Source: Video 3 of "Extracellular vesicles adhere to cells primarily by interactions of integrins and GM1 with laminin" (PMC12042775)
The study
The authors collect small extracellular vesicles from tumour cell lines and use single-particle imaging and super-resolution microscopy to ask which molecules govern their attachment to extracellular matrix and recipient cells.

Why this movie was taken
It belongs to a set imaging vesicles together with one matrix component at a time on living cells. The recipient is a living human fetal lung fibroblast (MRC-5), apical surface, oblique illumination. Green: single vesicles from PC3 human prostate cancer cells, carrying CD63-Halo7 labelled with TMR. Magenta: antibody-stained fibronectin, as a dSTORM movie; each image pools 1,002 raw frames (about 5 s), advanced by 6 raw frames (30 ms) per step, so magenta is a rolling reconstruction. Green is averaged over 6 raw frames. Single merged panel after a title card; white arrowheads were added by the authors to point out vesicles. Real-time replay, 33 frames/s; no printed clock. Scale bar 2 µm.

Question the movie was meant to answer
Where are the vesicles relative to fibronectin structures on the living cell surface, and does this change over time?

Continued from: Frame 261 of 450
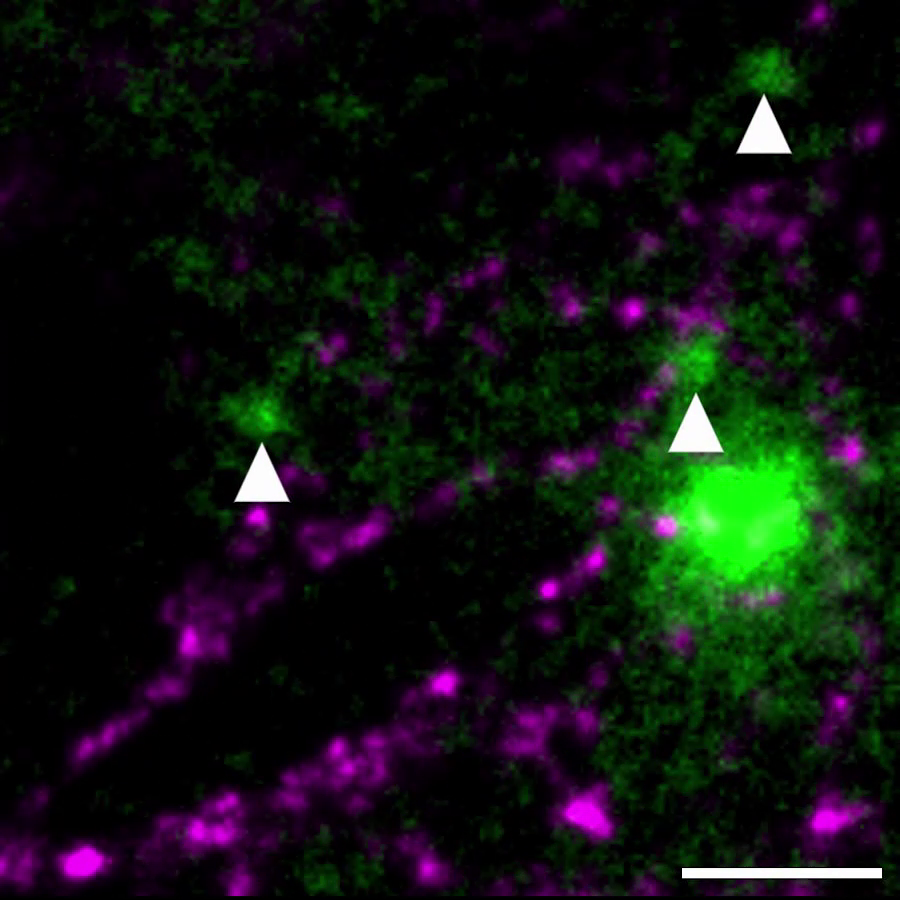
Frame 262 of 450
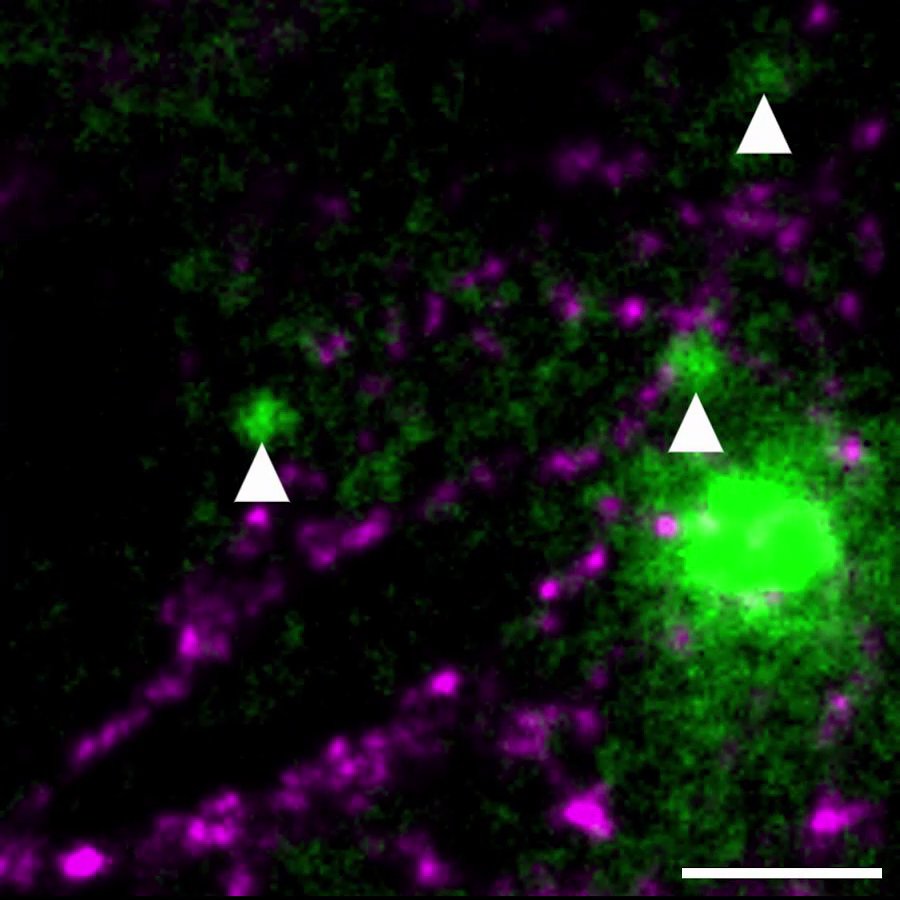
The bright CD63-Halo7-TMR particle is still moving over the fibroblast, so it has not been captured. In 30 ms its centre shifts about 0.25 µm farther from the dimmer vesicle, ending about 1.9 µm away, well beyond the wobble of a tethered vesicle. Its core also widens to about 1.5 µm and turns lobed. Since each image averages six raw frames, this probably combines clipping with a particle caught in several positions, though a loose cluster would look similar. Two successive short steps fit a large particle or one slowed by the nearby surface, but cannot tell these apart. The fibronectin patches it covers were there before and still do not show binding.

The three marked vesicles keep their sites. The left one brightens while the upper one dims, and these opposite changes suggest independent flicker rather than a shared focus shift. With over 99% of its data shared, fibronectin's constancy says nothing new.

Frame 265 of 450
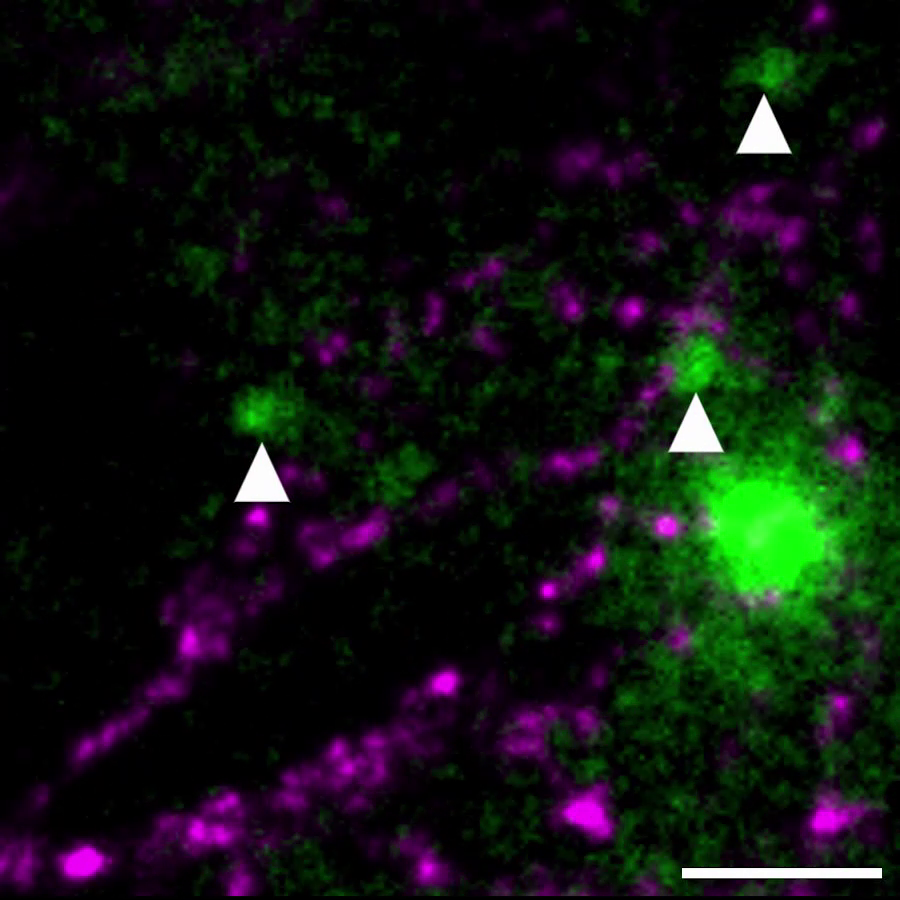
The bright CD63-Halo7-TMR particle has probably slowed at or just above the fibroblast surface, and it may be briefly held there. Over about 90 ms its centre moves out and back in steps of roughly 0.2 µm, ending only about 0.1 µm from its start, whereas a freely diffusing particle a few hundred nanometres across would probably wander more than half a micrometre. My earlier statement that it had not been captured was therefore too firm. Weak binding, crowding by surface matrix or simple drag near the membrane could each slow it, and 90 ms is too short to tell them apart.

Its clipped core shrinks to about 1.1 µm and loses its lobes, which suits less movement within each average, though a slight loss of light could also shrink it. The fibronectin spots beneath and beside it do not establish a bond.

The marked vesicles remain tethered: the left one fades and the upper one recovers, while the dimmer one stays beside its fibronectin patch. Fibronectin shares about 98% of its pooled data, so it cannot reveal remodelling.

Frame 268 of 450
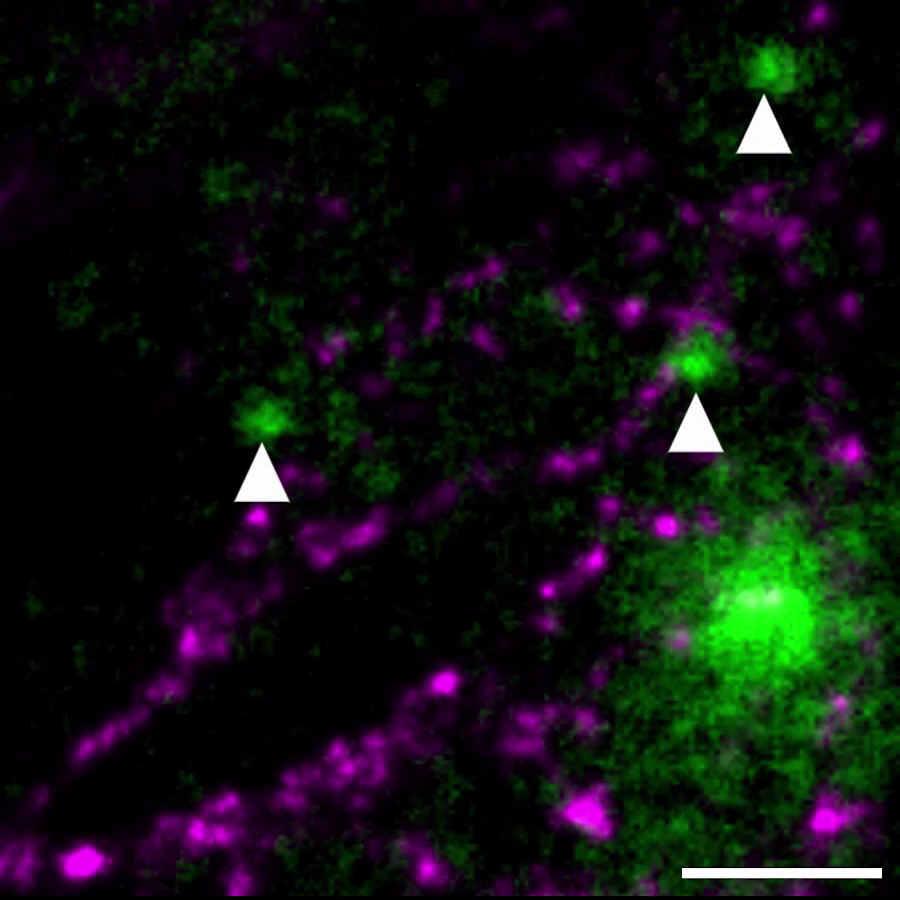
The bright CD63-Halo7-TMR particle has broken away from its slow spell over the fibroblast, so the brief hold I suggested was at most very weak and was probably just slow wandering near the surface. Its centre shifts about 0.2 µm in each of the first two 30 ms steps, then about 0.7 µm in the third, ending about 2.6 µm from the dimmer marked vesicle. The core shrinks while its surrounding haze spreads just before the long step, which suggests that the particle lifted slightly from focus and met less drag from the surface. An unusually long Brownian step or local flow could also explain it.

The particle now overlies a fibronectin patch that had lain at its edge. The patch stays put as the particle moves over it, so neither capture nor dragging of matrix is shown.

All three marked vesicles hold within about 0.1 µm. The dimmer one fades and recovers even as the particle recedes, so this change is probably its own flicker rather than borrowed light.

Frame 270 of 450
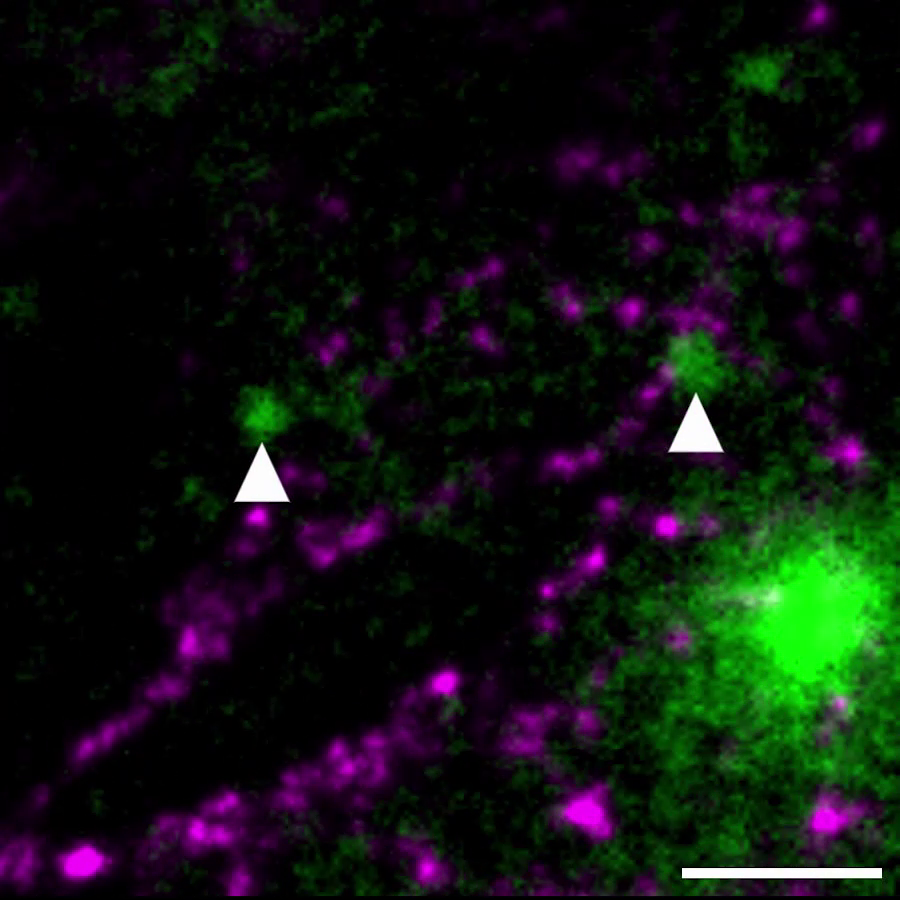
The bright CD63-Halo7-TMR particle has moved off the fibronectin patch it was covering, so that overlap was not stable binding. Its centre shifts only about 0.1 µm in the first 30 ms as its core dims and shrinks within a wider haze, then about 0.6 µm outward in the next 30 ms as the core brightens and broadens again. The patch stays in place and is left at the particle's inner edge. Dimming also came before the last long step, which fits a particle bobbing just above the fibroblast and moving more freely when it lifts, though two instances could be chance.

The upper vesicle has lost its arrowhead but is still detectable within about 0.1 µm of its site, dimmer than before. The authors may have stopped following it here, but detachment is not shown; bleaching, flicker or a small height change could explain the dimming. The other two hold their positions, the dimmer one fading again beside its fibronectin patch.

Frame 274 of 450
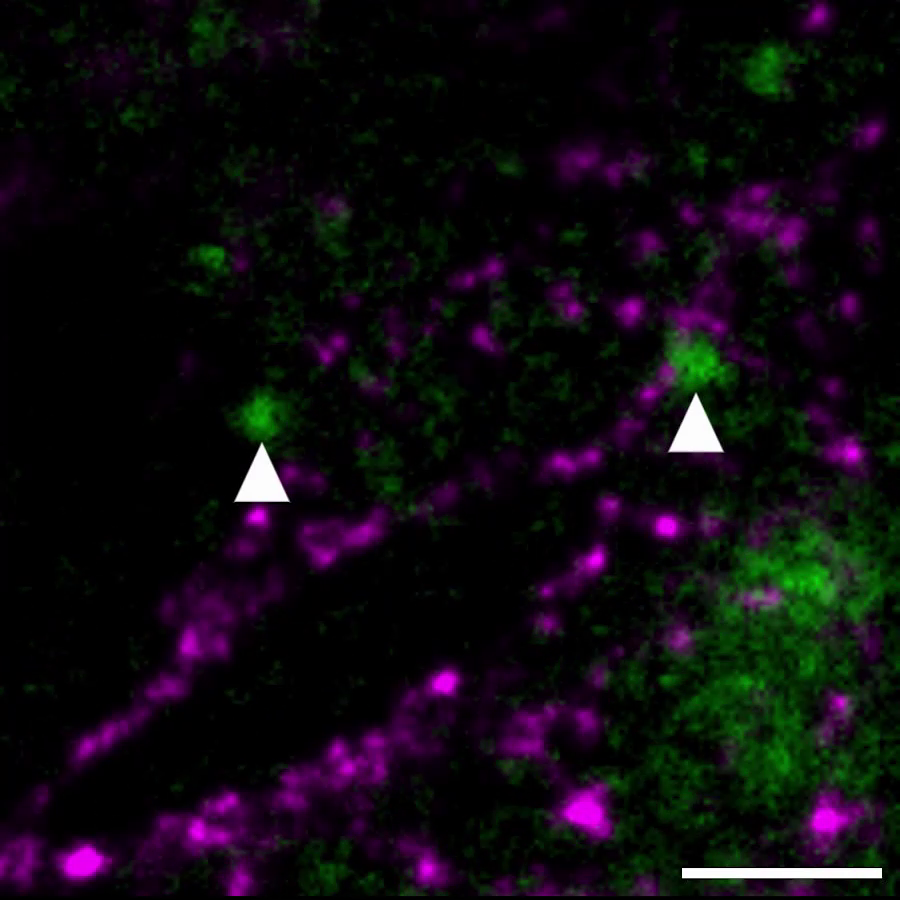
The bright CD63-Halo7-TMR particle has probably lifted off the fibroblast's surface after another short slow spell, so it was not stably captured. For about 90 ms its core stays within roughly 0.2 µm, then shrinks, and in the next 30 ms it vanishes, leaving only dim, broad haze. So abrupt a loss suits a rise out of focus better than bleaching of a source carrying this many dyes. The core again shrinks before the particle leaves, consistent with bobbing near the membrane. Some of the haze on the inner side was there beforehand and may come from another particle.

With the glare gone, only faint fibronectin spots lie within about 0.3-0.5 µm of where the core sat, and clear patches are farther off. Drag or a weak unlabelled contact therefore explains the pause better than a fibronectin bond.

The upper vesicle, though unmarked, stays visible at its old site, dipping and recovering but no brighter overall, so its dimming was not detachment. The two marked vesicles also stay put.

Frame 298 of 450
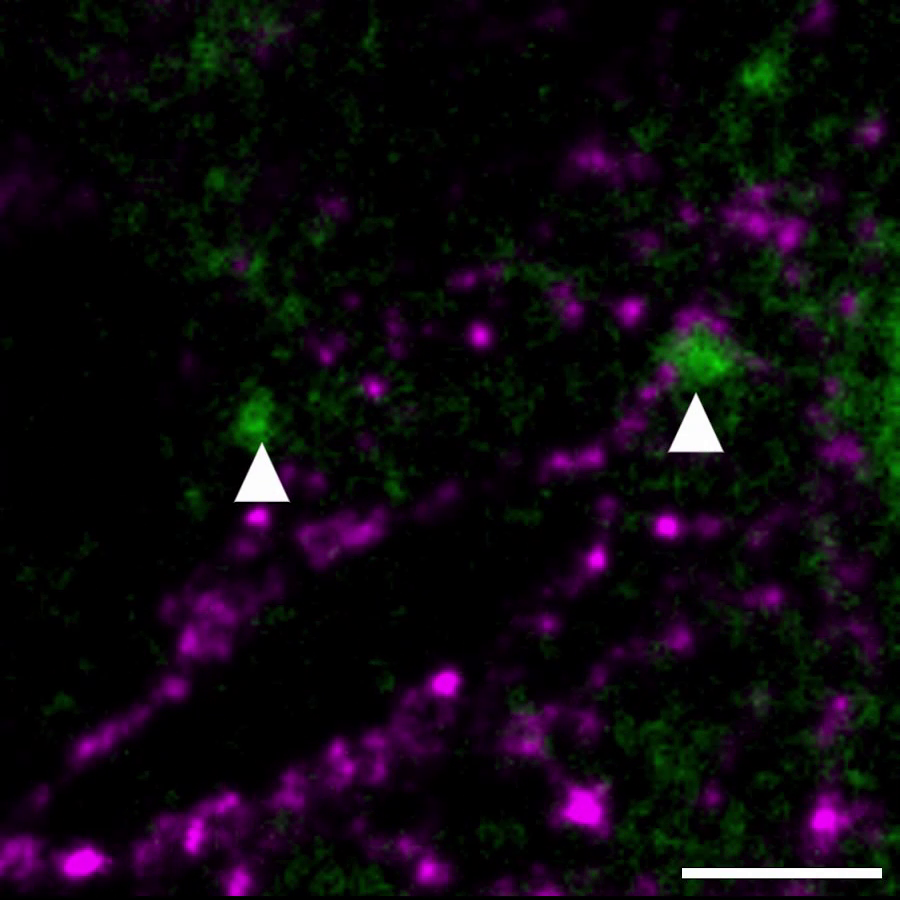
At least two out-of-focus CD63-Halo7-TMR particles pass over this part of the fibroblast without being captured, while the vesicles already there keep their hold. Just after the bright core was lost, one haze brightens farther into the cell's surface while another lies about 1.8 µm away near the old site; the first fades within about 0.1-0.2 s. The other shifts roughly 1 µm toward the level of the vesicle beside fibronectin, jumps outward, returns by 360 ms, and then stays at the edge of the view. It remains broad throughout and crosses fibronectin patches without pausing on them.

The two marked vesicles and the unmarked upper one stay within about 0.1 µm. The left one fades to roughly two-thirds of its brightness while holding its site, and the upper one continues to weaken; fading in place points to dye loss or a small height change rather than release. A faint, unmarked spot above the left vesicle persists through much of the interval, scattered by up to about 0.2 µm, near a weak fibronectin spot. Because a similar spot had been at this place for several seconds, it is probably another weakly labelled tethered vesicle.

Fibronectin keeps its layout, with about 86% of its data shared.

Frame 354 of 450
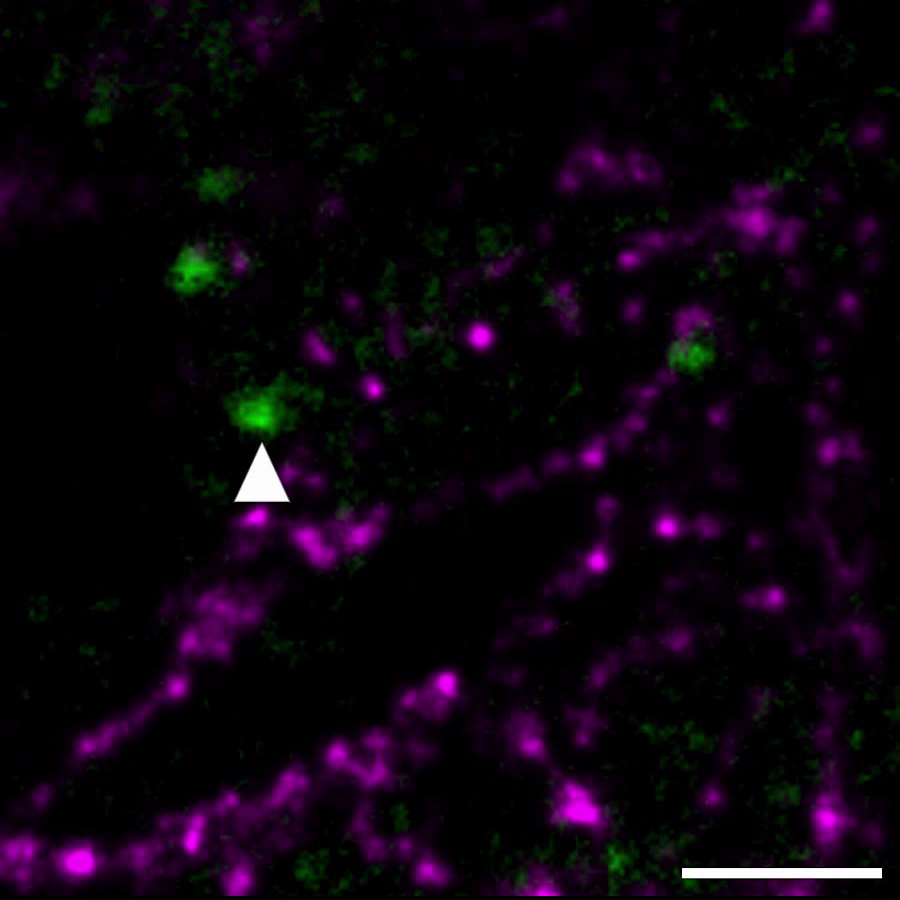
The fibroblast keeps hold of the vesicle beside fibronectin even as its CD63-Halo7-TMR signal switches between levels. About 1.1 s into this interval the signal drops abruptly to about a third, as its arrowhead is removed, stays low for about 0.45 s, then returns in the same place to most of its earlier brightness. Such switching suggests that few working dyes remain, or a small height change, rather than release. The vesicle now appears to fill a gap between a fibronectin patch and the end of a beaded fibril, but their clear edges are still about 0.25 µm from its centre, so contact is not shown.

The left vesicle jumps back to full brightness within about 60 ms early on, at a site clear of fibronectin, so its fading was not permanent bleaching. Near it, the unmarked spot persists and ends brighter within about 0.2-0.3 µm of its former site, and a fainter one holds its place farther up, supporting additional tethered vesicles. The upper vesicle fades to near the limit of detection, yet weak light remains at its site when images are averaged, so bleaching in place is likelier than detachment.

The haze at the edge flares near 0.2 and 0.6 s, then fades.

The main fibronectin fibrils persist in data independent of the first cell view, indicating a stable scaffold over about 6 s; local changes probably reflect blinking.

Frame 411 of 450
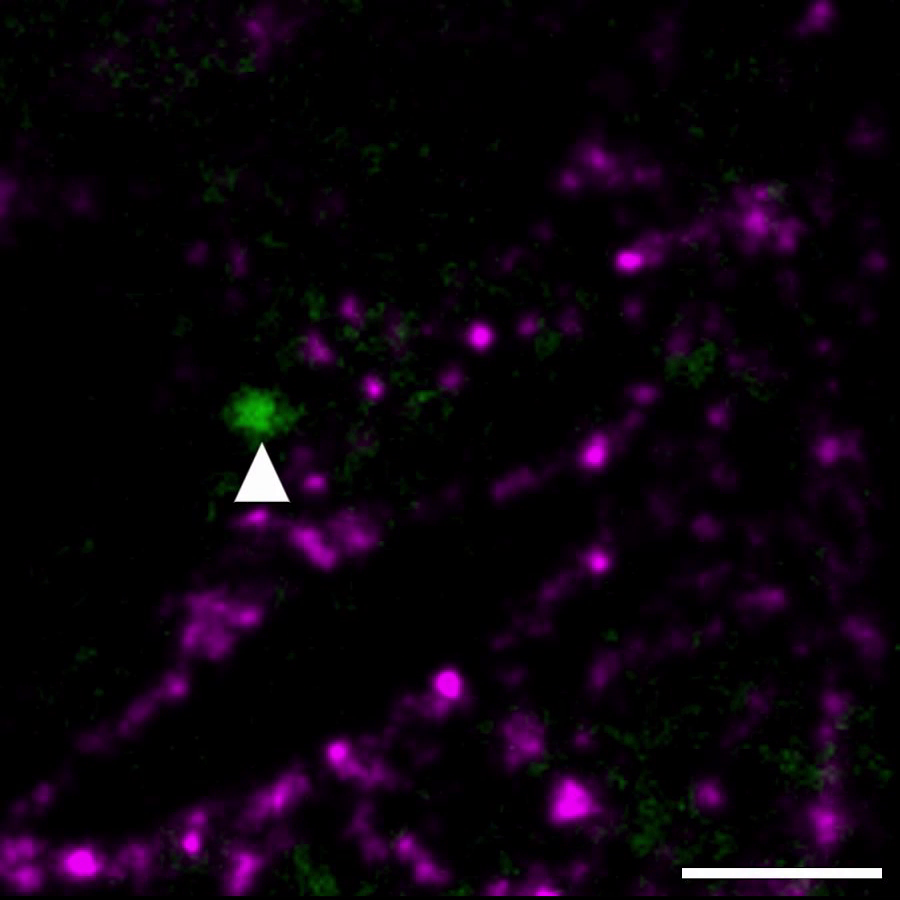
The fibroblast still holds the left vesicle at a site clear of fibronectin, now for about 7.8 s. Its CD63-Halo7-TMR spot changes shape and flickers but stays within about 0.1 µm of its old place, still some 0.6-0.9 µm from the nearest fibronectin spots. This persistence strengthens the case for an anchor other than detectable fibronectin, perhaps unlabelled laminin or a membrane receptor.

The vesicle beside fibronectin loses most of its light in one drop about 180 ms in, then dims further to about a tenth of its starting level. Averaged images still show weak signal within about 0.05 µm of its old site, so bleaching of dyes on a vesicle that remains tethered explains the loss better than release. The upper vesicle likewise leaves a weak trace in place. The brighter unmarked spot above the left vesicle, by contrast, vanishes between two images about 90 ms in and leaves nothing; it may have lost its last dye, left the focal plane or detached. The fainter one beyond it persists weakly at a fixed site.

The fibronectin patch and fibril end flanking the faded vesicle also weaken, so the apparent gap-filling is not a reliable sign of contact. Because about two-thirds of the pooled data are shared and the main fibrils persist, blinking explains this better than remodelling.

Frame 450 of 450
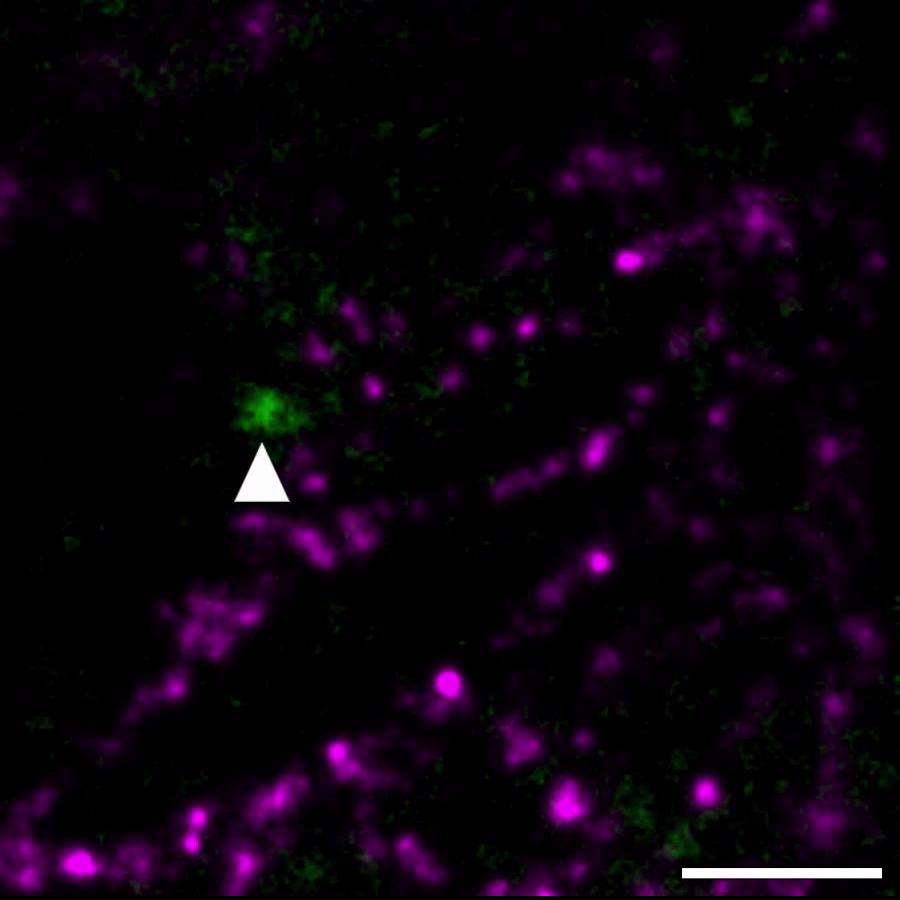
The fibroblast still holds the left vesicle clear of fibronectin at the end, now for about 9 s. Over this last 1.2 s its CD63-Halo7-TMR spot flickers and changes shape, ending with a dimmer image but no steady decline, and its centre stays within about 0.1 µm, roughly 0.6-0.8 µm from fibronectin. Across the whole cell view the vesicle and the fibronectin scaffold shift together by only about 0.04 µm, so it is fixed relative to the matrix, whether this small shift is stage drift or slow movement of the cell surface.

The vesicle beside fibronectin does not brighten again, but averaged images still show weak light at its site to the end, as they do for the upper vesicle. Both therefore probably remain attached with few unbleached dyes.

Fibronectin beads trade brightness while the fibrils keep their layout; with about 77% of the data shared, blinking is the likelier cause. Compared with the first cell view, which shares no data, the main scaffold persists.

So this movie argues against visible fibronectin being needed for stable attachment. It cannot identify the anchor: laminin, a membrane receptor or undetected fibronectin remain possible, and the sample is only a few vesicles. Other work found that PC3 vesicles bind laminin through α6 integrins, and that the integrins on tumour vesicles bind fibronectin poorly [PMC13276562].

